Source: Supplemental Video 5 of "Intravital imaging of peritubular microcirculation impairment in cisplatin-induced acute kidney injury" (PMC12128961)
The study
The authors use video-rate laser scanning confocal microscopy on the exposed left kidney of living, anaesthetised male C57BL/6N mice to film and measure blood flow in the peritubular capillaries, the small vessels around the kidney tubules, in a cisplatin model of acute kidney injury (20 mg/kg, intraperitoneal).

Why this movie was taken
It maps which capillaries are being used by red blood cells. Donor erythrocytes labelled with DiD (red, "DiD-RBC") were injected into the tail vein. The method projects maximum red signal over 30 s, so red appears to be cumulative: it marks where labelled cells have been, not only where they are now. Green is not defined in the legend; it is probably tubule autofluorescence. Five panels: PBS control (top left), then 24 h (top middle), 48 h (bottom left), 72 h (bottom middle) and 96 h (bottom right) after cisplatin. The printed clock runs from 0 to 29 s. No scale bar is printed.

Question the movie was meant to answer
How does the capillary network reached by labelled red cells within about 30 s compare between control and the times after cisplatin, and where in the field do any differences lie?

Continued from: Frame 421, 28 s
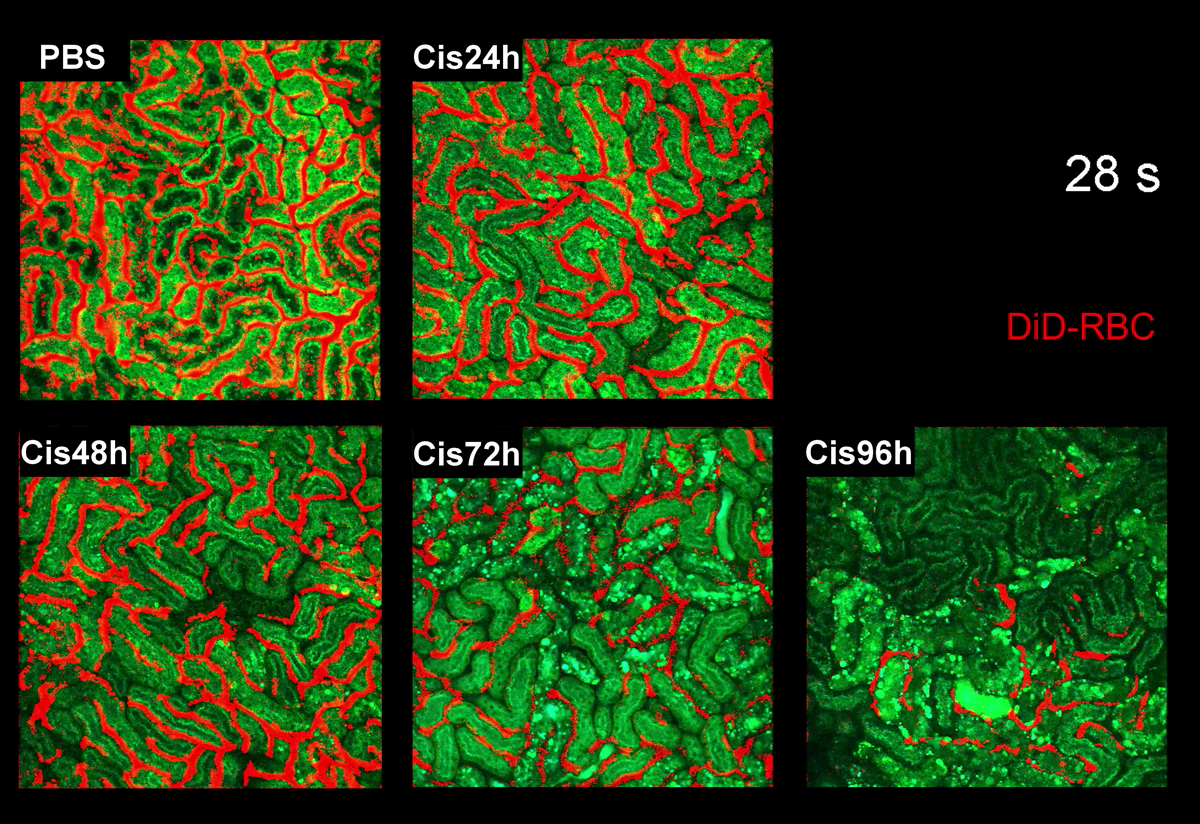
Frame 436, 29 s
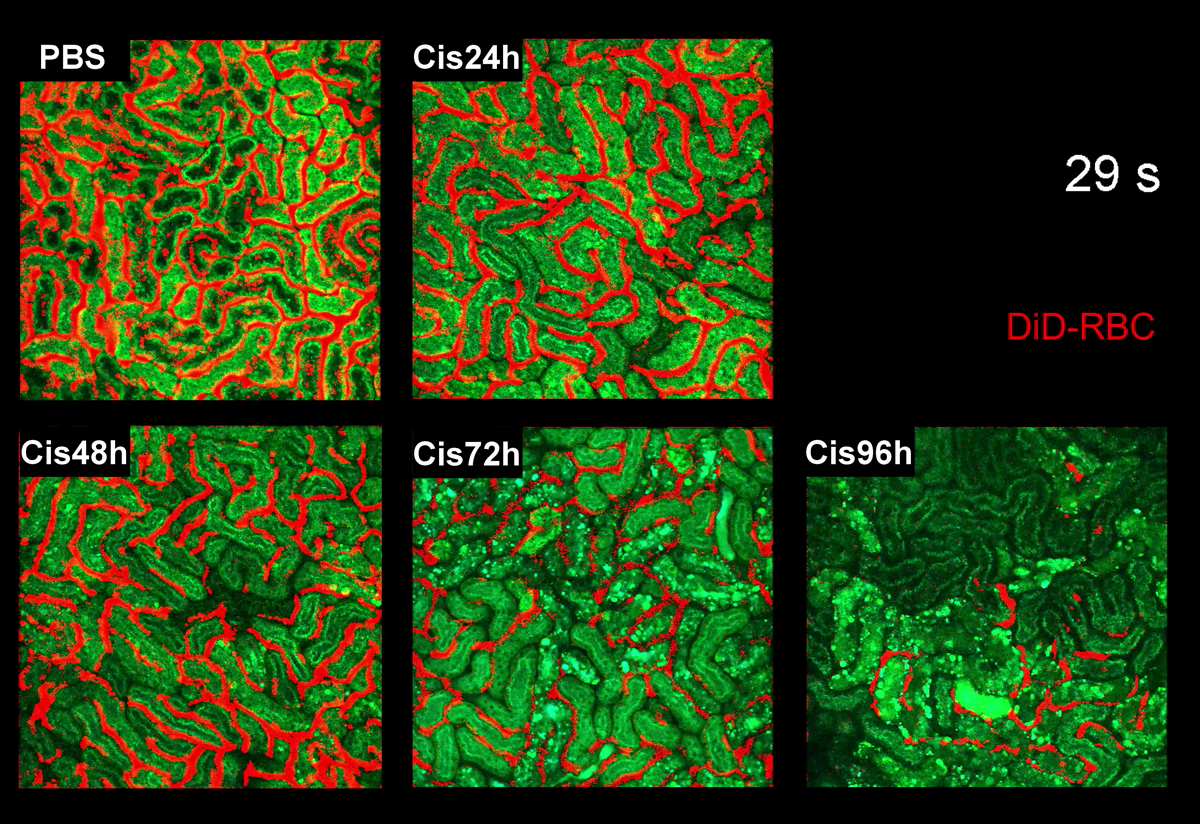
Labelled red cells add almost nothing during this last second: a short stretch beside a tubule at 48 h, a short link between tubules at 72 h, and a little thickening of the isolated segment at 96 h. Because the projection keeps every earlier track, this plateau does not mean flow has stopped: cells retracing a marked vessel add nothing, and a cell that halted would look the same as one that passed through.

The final maps therefore show which capillaries were used at least once, not how fast or how often. In the control, labelled cells border nearly every tubule. Against its total track length, the 24 h field has about three-quarters, 48 h about two-thirds, 72 h somewhat over a third and 96 h about an eighth. At 48 h the clearest gap is central, where the tissue is dark and may lie partly out of focus. At 96 h the unreached territory still shows tubule outlines, so a lost focal plane alone is unlikely to explain it, although its dimness could hide some weakly labelled cells and may mark a different tubule segment. Uneven supply remains the likelier reading, but is not proven here, nor is the site of the resistance.

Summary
Peritubular capillaries form a mesh that supplies oxygen to the tubules and takes up the fluid they reabsorb. DiD-labelled donor red cells reveal which capillaries they have used. In the control kidney, cells follow one another through many parallel vessels, so beads at 0 s join into a nearly complete mesh by 8 to 12 s and then mostly retrace it. At 24 h after cisplatin, cells build a similar but more open network and are still adding routes at 21 to 23 s. At 48 h they start sparse, fill patches by 8 s, and keep adding streaks until 25 to 28 s, suggesting intermittent supply. At 72 h they trace discontinuous routes, with one still appearing at 23 s. At 96 h a few cells mark scattered segments, half of them after 11 s; two tracks, at 20 to 22 s and 24 to 27 s, advance by only two or three cell diameters each second, so flow there is slow as well as sparse. A dim territory of tubules with preserved outlines stays almost unreached. Reduced or uneven supply is probable, but plugging, capillary constriction and scarce circulating label remain possible.

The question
The movie answers this partly. At 29 s, total track length relative to the control is about three-quarters at 24 h, two-thirds at 48 h, somewhat over a third at 72 h and an eighth at 96 h. The injured networks also fill later: the share of the final map found after 16 s is about 3% in the control, 8% at 24 h, 13% at 48 h, 9% at 72 h and 23% at 96 h. The losses are uneven: centrally at 48 h, in gaps beside preserved and globule-filled tubules alike at 72 h, and mainly in a dim, preserved territory at 96 h. With one field per time and unknown label dose, the movie shows neither how typical this is nor its cause. An unmarked capillary may still carry plasma or unlabelled cells: in the study's companion film, plasma dye fills much of the mesh at 72 h and part of it at 96 h while few labelled cells are seen.

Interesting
1. At 96 h, tracks are about ten times denser in globule-rich tissue, around the cast-like tubule, than in the globule-poor tissue, although some preserved tubules near that cluster also have tracks. Supply and visible injury may be partly uncoupled, or the dim territory may be a different tubule segment, since S1 and S2 differ in autofluorescence in mice (PMC8988037). Confidence in the pattern is moderate, since few vessels are marked. Test: label plasma and tubule segments, image arterioles, and stain for hypoxia and KIM-1.

2. Many control tubules have open lumens, whereas many tubules after cisplatin, already at 24 h, show only slits. Lumens may narrow if filtration falls, so filtration might drop before the capillary network shrinks. However, in the study's tracer film lumens at 48 h still fill, so slits do not mean that filtration has stopped. Confidence is low, because focal depth and tubule segment could differ. Test: follow a freely filtered fluorescent tracer in the same fields, including at 24 h.

3. The creeping tracks at 96 h suggest vessels that are open but poorly driven or narrowed. After ischaemia in rats, pericytes constrict peritubular capillaries while arterioles are unaffected (PMC8947765), so the resistance need not lie upstream. Confidence in the slow advance is moderate, as it is seen in two vessels, and in the cause low. Test: measure plasma-filled diameter, cell speed and flux in each vessel, and label pericytes, leukocytes and platelets. The speckled tracks at 72 h are not good evidence of narrowing, because weak label or image noise could break them up.

